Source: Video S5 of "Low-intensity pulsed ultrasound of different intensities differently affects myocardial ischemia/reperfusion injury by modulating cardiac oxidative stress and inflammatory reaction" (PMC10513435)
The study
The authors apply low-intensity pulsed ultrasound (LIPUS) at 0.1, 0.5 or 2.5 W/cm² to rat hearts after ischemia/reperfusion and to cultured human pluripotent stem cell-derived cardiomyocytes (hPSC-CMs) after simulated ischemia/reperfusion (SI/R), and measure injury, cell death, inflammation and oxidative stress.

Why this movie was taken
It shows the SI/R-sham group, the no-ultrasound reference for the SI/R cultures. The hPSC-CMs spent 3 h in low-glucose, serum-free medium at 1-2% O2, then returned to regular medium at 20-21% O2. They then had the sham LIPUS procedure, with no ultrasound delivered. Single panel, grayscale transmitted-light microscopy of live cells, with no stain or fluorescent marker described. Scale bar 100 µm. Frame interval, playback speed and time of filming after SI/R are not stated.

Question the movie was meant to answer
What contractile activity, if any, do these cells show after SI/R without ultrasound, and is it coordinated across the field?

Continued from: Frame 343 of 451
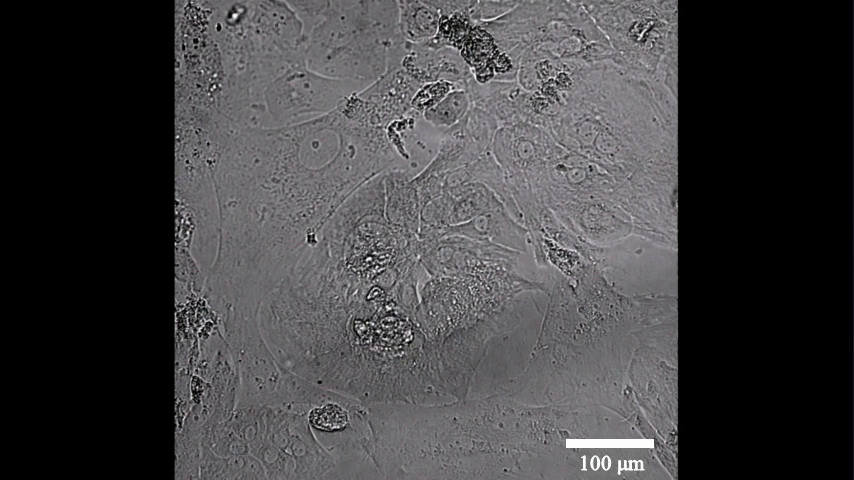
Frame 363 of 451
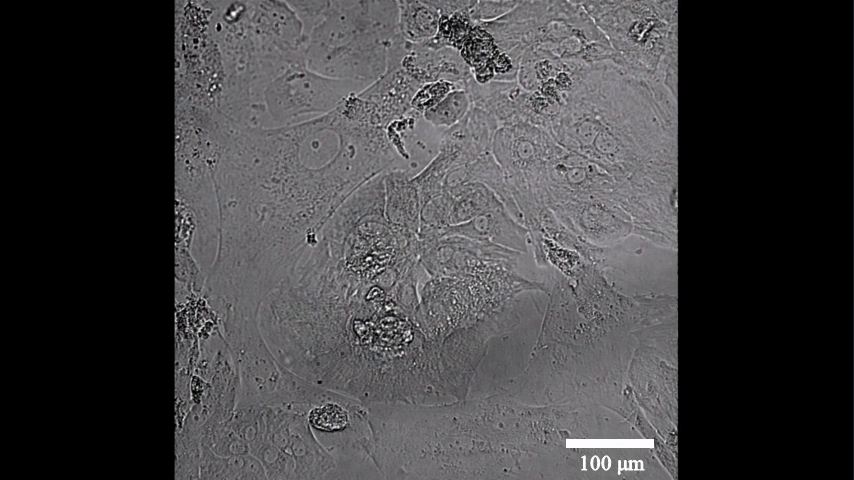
The cardiomyocytes rest through frame 359 and then contract together at frames 360-361, 22 frames after the last onset. At frame 361 the side group's granules and overlying debris are displaced by about 1.7 µm, the central fragment by about 1.4 µm and the lower flank by 0.6-0.7 µm. By frame 363 the side group has nearly recovered and the centre and lower flank are on their way back.

The rest before this beat bears on another possibility. In other cardiomyocytes, calcium overload after reoxygenation can make the sarcoplasmic reticulum leak calcium and trigger extra beats soon after a normal one. No early beat or local twitching appears between the regular contractions, so visible triggered activity is absent here. A regular beat does not by itself exclude it, since calcium release also helps drive normal pacemaking, and small releases that do not move the cells would escape detection.

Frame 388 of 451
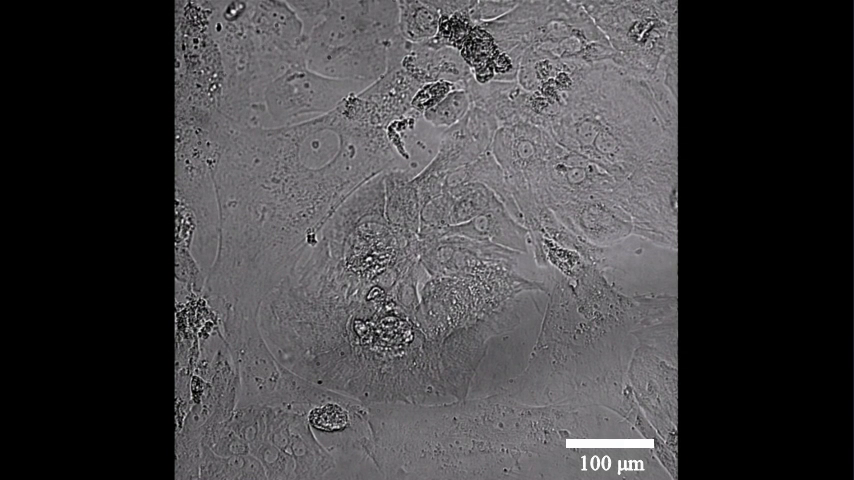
The cardiomyocytes settle by about frame 367, rest, and beat again from frame 384, 23 frames after the last onset; by frame 388 they are nearly relaxed. The side group's granules and overlying debris move about 1.6 µm at frames 384-385, and the central clump and fragment travel about 1 µm or slightly more, with the clump swinging away from the upper sheet as the side group starts to relax.

The flat, attached cells show no new rounding or blebbing, so no visible cell death accompanies the beating, although early injury without shape change would be missed. That fits other work in which immature hPSC-CMs kept beating after hypoxia and reoxygenation with little cell death, probably because they rely heavily on glycolysis (PMC6481709). The maturity of the present cells is not known, so their steady activity may reflect that resistance or a mild insult.

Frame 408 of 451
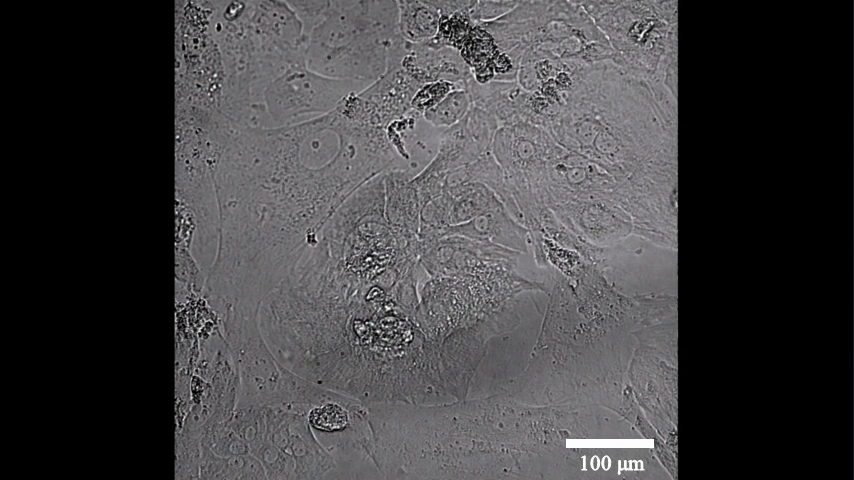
The cardiomyocytes rest from about frame 391 to 404 and contract again at frames 405-406, 22 frames after the last onset. At frame 406 the side group's granules and overlying debris are displaced by about 1.7 µm and the central granular cell and fragment by more than 1 µm. By frame 408 the side group has almost recovered and the centre is returning.

The side, upper and central cells again start within the same frame or two, and the same neighbours stay out: the rounded body, the cells around it and the opposite side of the field do not move. The boundary between beating and quiet territory has therefore stayed fixed. A stable boundary fits a lasting difference, such as non-myocytes, missing gap junctions or permanently injured cells, better than intermittent conduction block, which should let some impulses across.

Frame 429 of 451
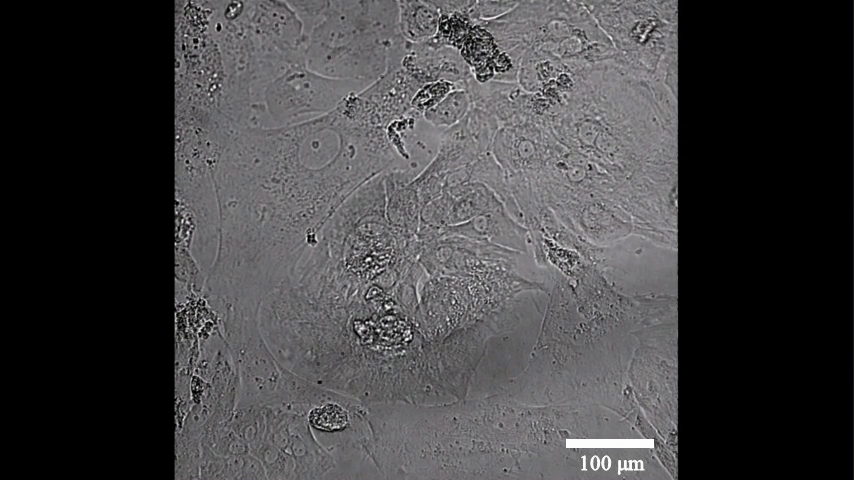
The cardiomyocytes settle by about frame 412, rest through frame 426, and are at the peak of another contraction by frame 429. Movement begins at frame 427, about 21-22 frames after the last onset. The side group's granules and overlying debris shift by about 1.7 µm, the border between the paired nuclei and the neighbouring dark granules lose definition, and the upper clump moves nearly 1 µm, while the lower rounded body stays put, so local shortening fits best. The return to rest has yet to be seen.

The centre moves in the same step: the fragment shifts by about 1 µm and the clump is drawn toward the upper sheet.

Onset spacings have stayed within about 21-24 frames throughout, so the pacemaker shows no slowing, wandering or dropped beats. Such regularity also implies that the route from the pacemaking site into these cells is reliable, although the site itself cannot be located from movement alone.

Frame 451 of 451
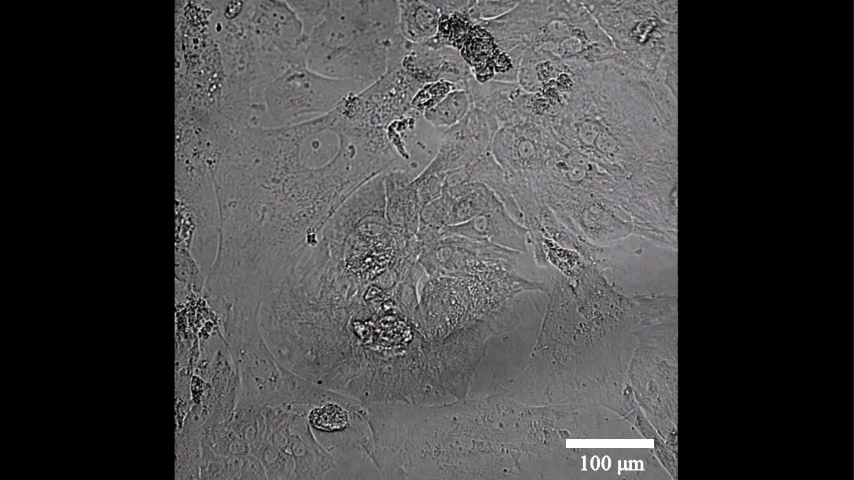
The cardiomyocytes relax promptly, rest, and contract again as the movie ends. By frame 433 the side group's granules and debris are back in place, and the cells rest through frame 449. Movement starts at frame 450, and at frame 451 the side group is displaced by about 1.7 µm, the central fragment by about 1.6 µm and the upper clump by nearly 1 µm. Relaxation from this last beat is not recorded.

The final onset comes about 23 frames after the previous one, the usual interval. Across the movie the cells contract at the start and then 20 more times, about 22 frames apart, with a spread of only about 5 per cent, which is near the limit of the frame timing.

Overall, this culture keeps a regular beat after SI/R. Side, upper and central cells join in every beat, with the centre slightly later, while the cells around the lower rounded body and across the opposite side never visibly join, so coordination is reliable but regional.

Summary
Cardiomyocytes in this sheet kept a regular beat after SI/R without ultrasound. hPSC-CMs typically beat when a spontaneously firing cell depolarises its neighbours through gap junctions, calcium release engages the sarcomeres, and calcium removal lets them relax. Frame 1 catches a contraction that relaxes by about frame 10. Twenty further contractions start at about frames 27, 48, 70, 93, 115, 138, 159, 181, 202, 226, 249, 271, 295, 316, 339, 361, 384, 406, 427 and 450. Spacings are 21-24 frames, averaging about 22. Each beat lasts roughly 4-8 frames, and the cells return to the same resting positions, as at frames 114, 225 and 309. Calcium removal and cross-bridge detachment therefore probably still worked, without lasting contracture. The side and upper cells (about 1-2 µm) and the centre (about 1-3 µm) move in every beat; the cells around the lower rounded body and across the opposite side stay still. Real time is unknown.

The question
These cells show regular, brief, fully reversible contractions after SI/R without ultrasound, coordinated across the centre, upper sheet and side but not the whole field. The movie answers this well for rhythm and extent. Whole beats can be followed at frames 25-31, 93-99, 181-187, 226-232 and 294-303; the contraction at frame 451 lacks its recovery. All moving regions start within a frame or two in every beat, which supports coupling, but mechanical pull could contribute. The stillness of the lower and opposite cells argues against field-wide beating. Without the real frame interval, beats per minute cannot be calculated. In the companion movie of uninjured sham cells, beats come about every 34 frames with similar regularity, so this culture would be faster if both were filmed at the same rate. One field per group and no pre-injury view of these cells mean that neither the rate nor the quiet areas can be attributed to SI/R.

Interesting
1. The side group shortens and relaxes first and the centre peaks a frame or two later, partly in the opposite direction, as at frames 181-183 and 226-228. The central cells probably generate their own force, after later excitation or with slower kinetics; elastic recoil is the alternative. In other hPSC-CM sheets the order of contraction need not follow the order of excitation (PMC7511828). Confidence in the order is fairly high, in the cause low. Fast voltage or calcium imaging with traction-force measurement would separate these.

2. The central fragment moves about 2-3 µm at frames 1, 48, 93 and 138, but about 1-2 µm in other beats. Contraction strength may vary or decline, but each beat is caught at only a few stages, so this may be sampling. Confidence is low. Recording at a higher, known frame rate would settle it.

3. One broad cell in the upper sheet, with no clear beat, appears to have a nucleus about 45 µm wide with a prominent nucleolus. It may be a polyploid cardiomyocyte or an enlarged non-myocyte, perhaps predating SI/R. Confidence is low, since the outline could be something else. Quantitative DNA staining with troponin and fibroblast markers, before and after SI/R, would test this.

